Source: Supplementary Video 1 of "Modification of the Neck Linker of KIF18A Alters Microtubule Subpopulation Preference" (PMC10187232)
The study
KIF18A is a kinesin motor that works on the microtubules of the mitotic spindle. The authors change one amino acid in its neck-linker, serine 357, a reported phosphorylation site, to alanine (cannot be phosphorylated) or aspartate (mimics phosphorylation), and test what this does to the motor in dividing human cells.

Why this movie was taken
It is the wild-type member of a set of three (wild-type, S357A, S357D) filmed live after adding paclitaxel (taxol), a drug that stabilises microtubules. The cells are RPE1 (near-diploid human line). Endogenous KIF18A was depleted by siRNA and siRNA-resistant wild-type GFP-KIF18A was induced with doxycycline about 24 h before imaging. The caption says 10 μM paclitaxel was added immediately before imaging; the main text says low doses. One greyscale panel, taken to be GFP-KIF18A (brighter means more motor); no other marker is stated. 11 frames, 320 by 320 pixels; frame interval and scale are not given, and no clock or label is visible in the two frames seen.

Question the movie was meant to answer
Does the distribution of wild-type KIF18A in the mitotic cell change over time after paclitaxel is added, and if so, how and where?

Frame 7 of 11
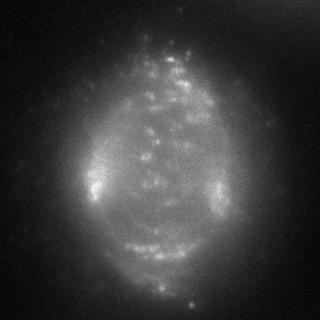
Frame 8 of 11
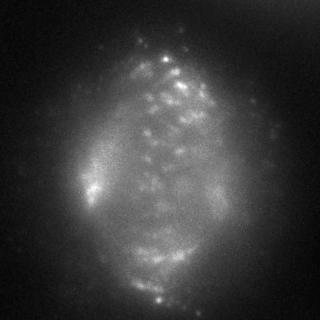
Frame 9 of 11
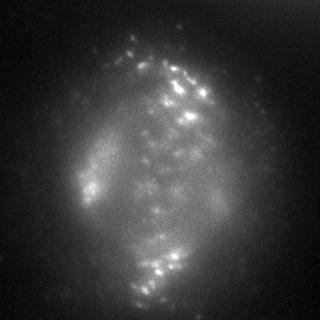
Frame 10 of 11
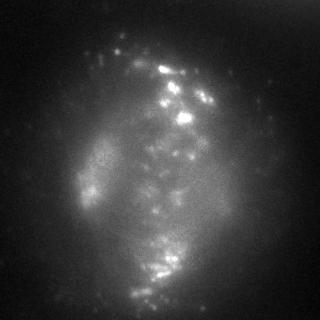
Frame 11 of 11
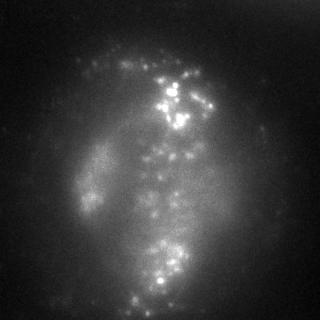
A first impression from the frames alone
The outermost KIF18A puncta curve toward the pole that keeps its motor pool. Frames: beyond the bright inner clusters, the outer row at one tip and the puncta at the opposite tip both trail toward the same side, that of the persistent polar pool. The whole band therefore looks bowed around that pole instead of straight. The notes describe beaded lines and chains but not this shared curvature. Inference: the outer puncta may mark plus ends of splayed or astral-like microtubules from one pole, giving an arc at roughly constant distance from it, while the other half-spindle contributes less. A tilted ring of plus ends seen in projection could also look bowed.

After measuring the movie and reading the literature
Outer motor spots ring the spindle, not one pole
In one cell filmed after a microtubule-freezing drug, faint spots of the motor KIF18A appear outside the spindle along a rounded outline centred near the spindle's middle, rather than on an arc around the one pole that stays bright.

A dividing RPE1 cell given taxol loads wild-type KIF18A onto its equator as its pole pools dim. The first reader saw the faintest late spots bend toward the pole that stays bright and proposed microtubule ends at fixed distance from it.

What cannot be tested comes first. The movie has no tubulin, centrosome or membrane label and no depth, and there is one wild-type taxol cell. So what the spots sit on, and whether taxol causes them, is open.

The spots are real. With bright structures masked, 16-20 pass in each late frame and no inverted-contrast peak does. They emerge around frames 5-7, about 2-3 minutes at the 30 s interval shown in Fig. S2. The lean is half right: 22-36 px toward the bright pole at the top, only 2-16 px at the bottom, which is cut by the frame edge; the plate is itself slanted.

The geometry disfavours one pole. In frames 9-11, three of three but from one cell, distance to the spindle midpoint varies by 11-12 px and distance to the bright pole by 28-31 px; the result survives pole jitter at the permissive threshold and weakens to 75-79% of bootstraps in some sparse settings. My selection window is midpoint-centred, which helps this answer. A hand-selected top row agrees. Three spots per frame also lie beside the fading pole in frames 8-11. Against me, an earlier envelope fit mixed with plate spots had wide intervals, was shifted toward the bright pole, and in frame 8 favoured that pole slightly.

Other movies add little. In S357A outer dots appear by eye, several on the side of the pole that faded, but automatic detection fails its false-peak control there, so I rely only on the visible dots. S357D has peripheral streaks from the start. The undrugged movies are weak controls.

My best account is a rounded, roughly spindle-centred outline seen in one plane (about 80% for this cell). That it is KIF18A on peripheral or astral-type microtubules is inference (about 60%). Sharpness changes at the two poles suggest tilt or refocus, without excluding true loss of motor from one pole.

The nearest known result is the paper's own S357D pattern, peripheral spots on both sides. The wild-type dots are visible but uncommented in Fig. S2. What remains is modest: one wild-type cell looks somewhat S357D-like minutes after taxol. A z-stack with tubulin, a centrosome marker and a vehicle control would decide it.

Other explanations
(1) Microtubules from the persistent pole alone, ends at constant radius (first reader): about 7%. For: top lean; envelope fit, especially frame 8. Against: automatic SD 28-31 vs 11-12 px, flank spots by the other pole, row geometry.
(2) Flat tilted equatorial ring in projection as sole cause: about 10%. For: opposite sharpness changes at the poles, slanted plate. Against: spots reach x 78-94 and 252-278, far outside the plate. Untested: needs z.
(3) Taxol-induced non-centrosomal peripheral microtubules: about 20%; not separable from the favoured inference without tubulin. For: described for high stabiliser doses (PMC4015978). Against: that work is on hours, here 2-3 min.
(4) Noise or display artefact: below 3% in WT (0 false peaks); NOT excluded for automatic detections in S357A.

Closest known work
Nearest: PMC10187232 (source; opened by passages and figures): peripheral KIF18A spots round the RPE1 spindle. Same pattern; differs in being S357D or sNL without drug. Left as new: the same look in one wild-type cell within minutes of taxol, already visible in Fig. S2.
PMC6337737 (opened by keyword): 10 um taxol for 10 min promotes KIF18A accumulation at K-fibre ends; sNL variants accumulate at peripheral K-fibres. No outer arc in passages read.
PMC4015978 (opened by keyword): stabilisers give microtubules at the mitotic cell periphery. No KIF18A; hours.
PMC3213134, PMC7924949: search openings only, not opened.

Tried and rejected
Circle fit to all outer maxima: contaminated by plate spots, residual 15-17 px. Envelope fit with synthetic pole arcs: too wide to decide; frame 8 went against my reading. S357A automatic detections: inverted-contrast peaks mostly exceed positive ones (e.g. 174 vs 56 at frame 9, z>6), so every automatic S357A measure is unreliable and is not used; at frame 9, z>10, it did not separate left pole from midpoint (21.3 vs 21.7). The raw box maximum for S357A poles was equal at frame 11 (51 vs 52); local contrast shows the left had faded (2.2 vs 21.3). S357D outer x positions were listed but spread widely and include streaks. Right-pole tracking after frame 8 locked onto plate spots; later positions are by eye. Movie 6 is dominated by spindle glow; movie 7 is S357D.

